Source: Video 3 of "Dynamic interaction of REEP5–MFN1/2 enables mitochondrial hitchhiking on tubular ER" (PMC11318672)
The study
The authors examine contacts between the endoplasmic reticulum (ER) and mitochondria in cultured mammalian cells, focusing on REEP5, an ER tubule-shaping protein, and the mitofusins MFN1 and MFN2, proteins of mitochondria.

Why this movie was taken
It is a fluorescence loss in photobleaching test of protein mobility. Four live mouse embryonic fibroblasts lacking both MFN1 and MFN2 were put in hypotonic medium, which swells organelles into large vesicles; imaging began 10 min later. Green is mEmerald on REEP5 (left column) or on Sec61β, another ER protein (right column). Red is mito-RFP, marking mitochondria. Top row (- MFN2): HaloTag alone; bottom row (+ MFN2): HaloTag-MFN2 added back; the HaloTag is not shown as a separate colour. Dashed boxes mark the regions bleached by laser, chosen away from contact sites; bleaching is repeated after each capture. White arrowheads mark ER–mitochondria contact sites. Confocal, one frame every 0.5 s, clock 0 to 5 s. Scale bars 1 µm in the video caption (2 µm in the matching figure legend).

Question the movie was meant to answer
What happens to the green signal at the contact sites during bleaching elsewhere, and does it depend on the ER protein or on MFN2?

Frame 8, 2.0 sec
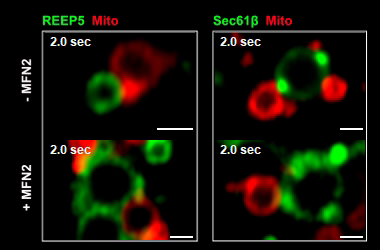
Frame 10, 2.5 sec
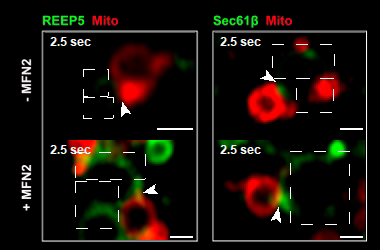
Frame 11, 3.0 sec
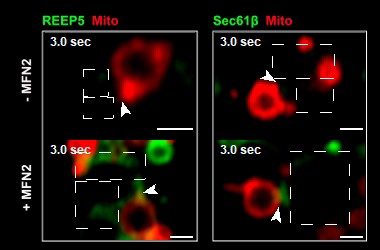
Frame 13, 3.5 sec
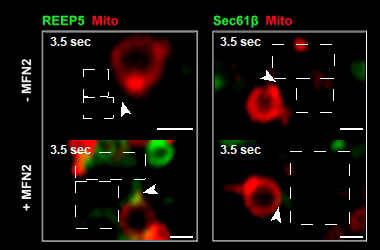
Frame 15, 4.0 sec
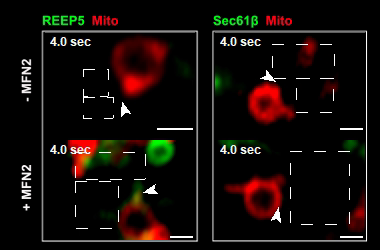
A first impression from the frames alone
After bleaching, mitochondria shift into the space the ER vesicle had occupied, so the vesicle may have collapsed or left. Frames: for 2 s the three mitochondria stay arranged around the round ER vesicle. Once bleaching starts, the marked mitochondrion outside the boxes stays put, but the two at or inside the boxes move, fade, return or change shape. By 4.0 to 5.0 s one lies over what was the vesicle's dark lumen. Inference: besides losing fluorescence, the vesicle may have shrunk, burst, moved in depth or released its mitochondria, perhaps through laser damage. An empty contact would then not always mean that Sec61β diffused out of intact membrane. Mitochondria passing above or below an intact vesicle are the main alternative.

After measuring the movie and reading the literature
Mitochondria drift over a bleached, initially intact ER vesicle
In the one cell where it was seen, two mitochondria moved partly over the place of a swollen ER vesicle after laser bleaching began, but the vesicle was still round and full size when the first overlap appeared, and what happened to it after the next frame or so cannot be seen.

The decisive test, a second unbleached ER marker, does not exist here, so the vesicle cannot be followed beyond about 3.0 s. What follows concerns one vesicle in one cell.

The observation is real. In the Sec61β panel without MFN2, three mitochondria surround a round ER vesicle. Red pixels in the inner 0.7 radius number zero in 5 of 5 frames before bleaching and 15 to 80 in 6 of 6 frames after it starts. The right mitochondrion moves over the vesicle edge, almost vanishes at 3.5-4.0 s, and red returns nearby; the top one covers the upper edge and outer lumen at 4.0-5.0 s. The marked mitochondrion stays put.

Collapse is not what began it. At 2.5 s the faint ring has radius 24.3 px against 22.6-23.7 before. Beneath the overlapping mitochondrion, green still peaks at the normal radius, 22-24 px, and is near zero farther out where red is equally bright, so the peak is true ER signal and the membrane is not dented. Mitochondrion and intact vesicle overlap in projection.

At 3.0 s the evidence weakens. The ring is undetectable. Two residual patches remain 47.4 px apart, as before bleaching; in a simulated control a 10 percent shrinkage would have given 41-46 px. Yet the patches border mitochondria, which might hold fragments apart. Peak green at the marked contact had fallen from saturated to 98 by 2.5 s, with the ring intact, and to 14 by 3.0 s. Most of that loss therefore does not need vesicle collapse, which supports the authors' reading of this contact; the last part is less certain.

Why the mitochondria moved is untested. They moved before bleaching too, and loss and return of red suggests movement in depth. Against a purely ordinary account, motion increased after bleaching in both panels without MFN2 (mean correlation 0.87 to 0.78 and 0.94 to 0.86) but hardly with MFN2; the one box-edge mitochondrion with MFN2 stayed within 2 px. Light-induced release, or longer real intervals because bleaching follows each capture, remains possible. One cell per panel cannot decide. The patch axis also turned 16 degrees at the first bleach, and the ring dimmed more than the saturated patches appeared to.

Figure 2B prints the displaced mitochondria without comment. A reviewer called the FLIP data over-interpreted and asked for curves. The nearest other paper opened, PMC11069511, bleaches hypotonic ER vesicles but reports no such collapse in the passages read. What is left is a modest caveat about single-plane FLIP, with low interest.

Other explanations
1. Collapse or burst by 3.0 s. For: ring undetectable at 3.0 s; patches may be fragments held by mitochondria. Against: round undented ring at 2.5 s; patch separation unchanged at 3.0 s. About 3 percent at 2.5 s, about 12 percent by 3.0 s.
2. Vesicle leaves, deforms or moves in depth after 3.0 s. For: deepest overlap at 4.0-5.0 s; other green bodies enter and leave the panel edges. Against: nothing direct. About 15 percent in addition.
3. Laser light loosens or moves mitochondria (can accompany 1 or 2, or occur with an intact vesicle). For: whole-panel red correlation falls after bleaching in both panels without MFN2, 0.87 to 0.78 and 0.94 to 0.86. Against: in REEP5+MFN2 the one mitochondrion at a box stays within 2 px with correlation 0.92-0.99 after bleaching; in REEP5-MFN2 the mitochondrion that moves is outside the boxes; the right mitochondrion and passing ones moved before bleaching. Two cells per MFN2 state cannot decide whether MFN2 matters.
4. Clock artefact: a bleaching round follows each capture and the figure labels its end image 5.5 s versus 5.0 s, so later intervals may be longer. For: would raise apparent motion, as in two panels. Against: +MFN2 panels hardly change. Partial contributor at most.
5. Bleaching of red: explains slow dimming, not loss with return at 4.5 s, though the returning red may be another mitochondrion.

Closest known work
PMC11318672 (source, opened): same movie; reports Sec61β loss at the contact, not the mitochondrial rearrangement.
PMC11069511 (passages opened), the nearest other paper opened: giant ER and ER-mitochondria vesicles made by hypotonic medium, partly bleached for FRAP, ruptured mechanically by micropipette. Same: swollen ER vesicles and bleaching. Different: collected vesicles; no collapse from bleaching in the passages read.
PMC4611486 (not opened; abstract opening): light damage is greater at shorter wavelengths, general support for rival 3.
PMC11853634 (not opened; abstract opening): phototoxic mitochondrial shape change, other cells and phenotype.
King et al. 2020 (cited by the source for swelling): searched for, not found.
Left as new: only the uncommented mitochondrial rearrangement in one cell.

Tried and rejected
Ring average at 3.0 s, a test of whether the whole vesicle was still there: no signal, so it cannot tell. Green after 3.0 s to locate the vesicle: equals cross-talk. Checkerboard green inside mitochondria as ER: cross-talk of red. My earlier statement that other panels show no comparable change was too strong: REEP5 without MFN2 also moves more after bleaching. Videos 1, 2 and 15 as controls: they offer swelling without bleaching or bleaching without swelling. Physical lengths are left in pixels because the same bar is 1 µm in the video legend and 2 µm in the figure legend. Searches for bleaching-caused ER vesicle collapse found no direct precedent.

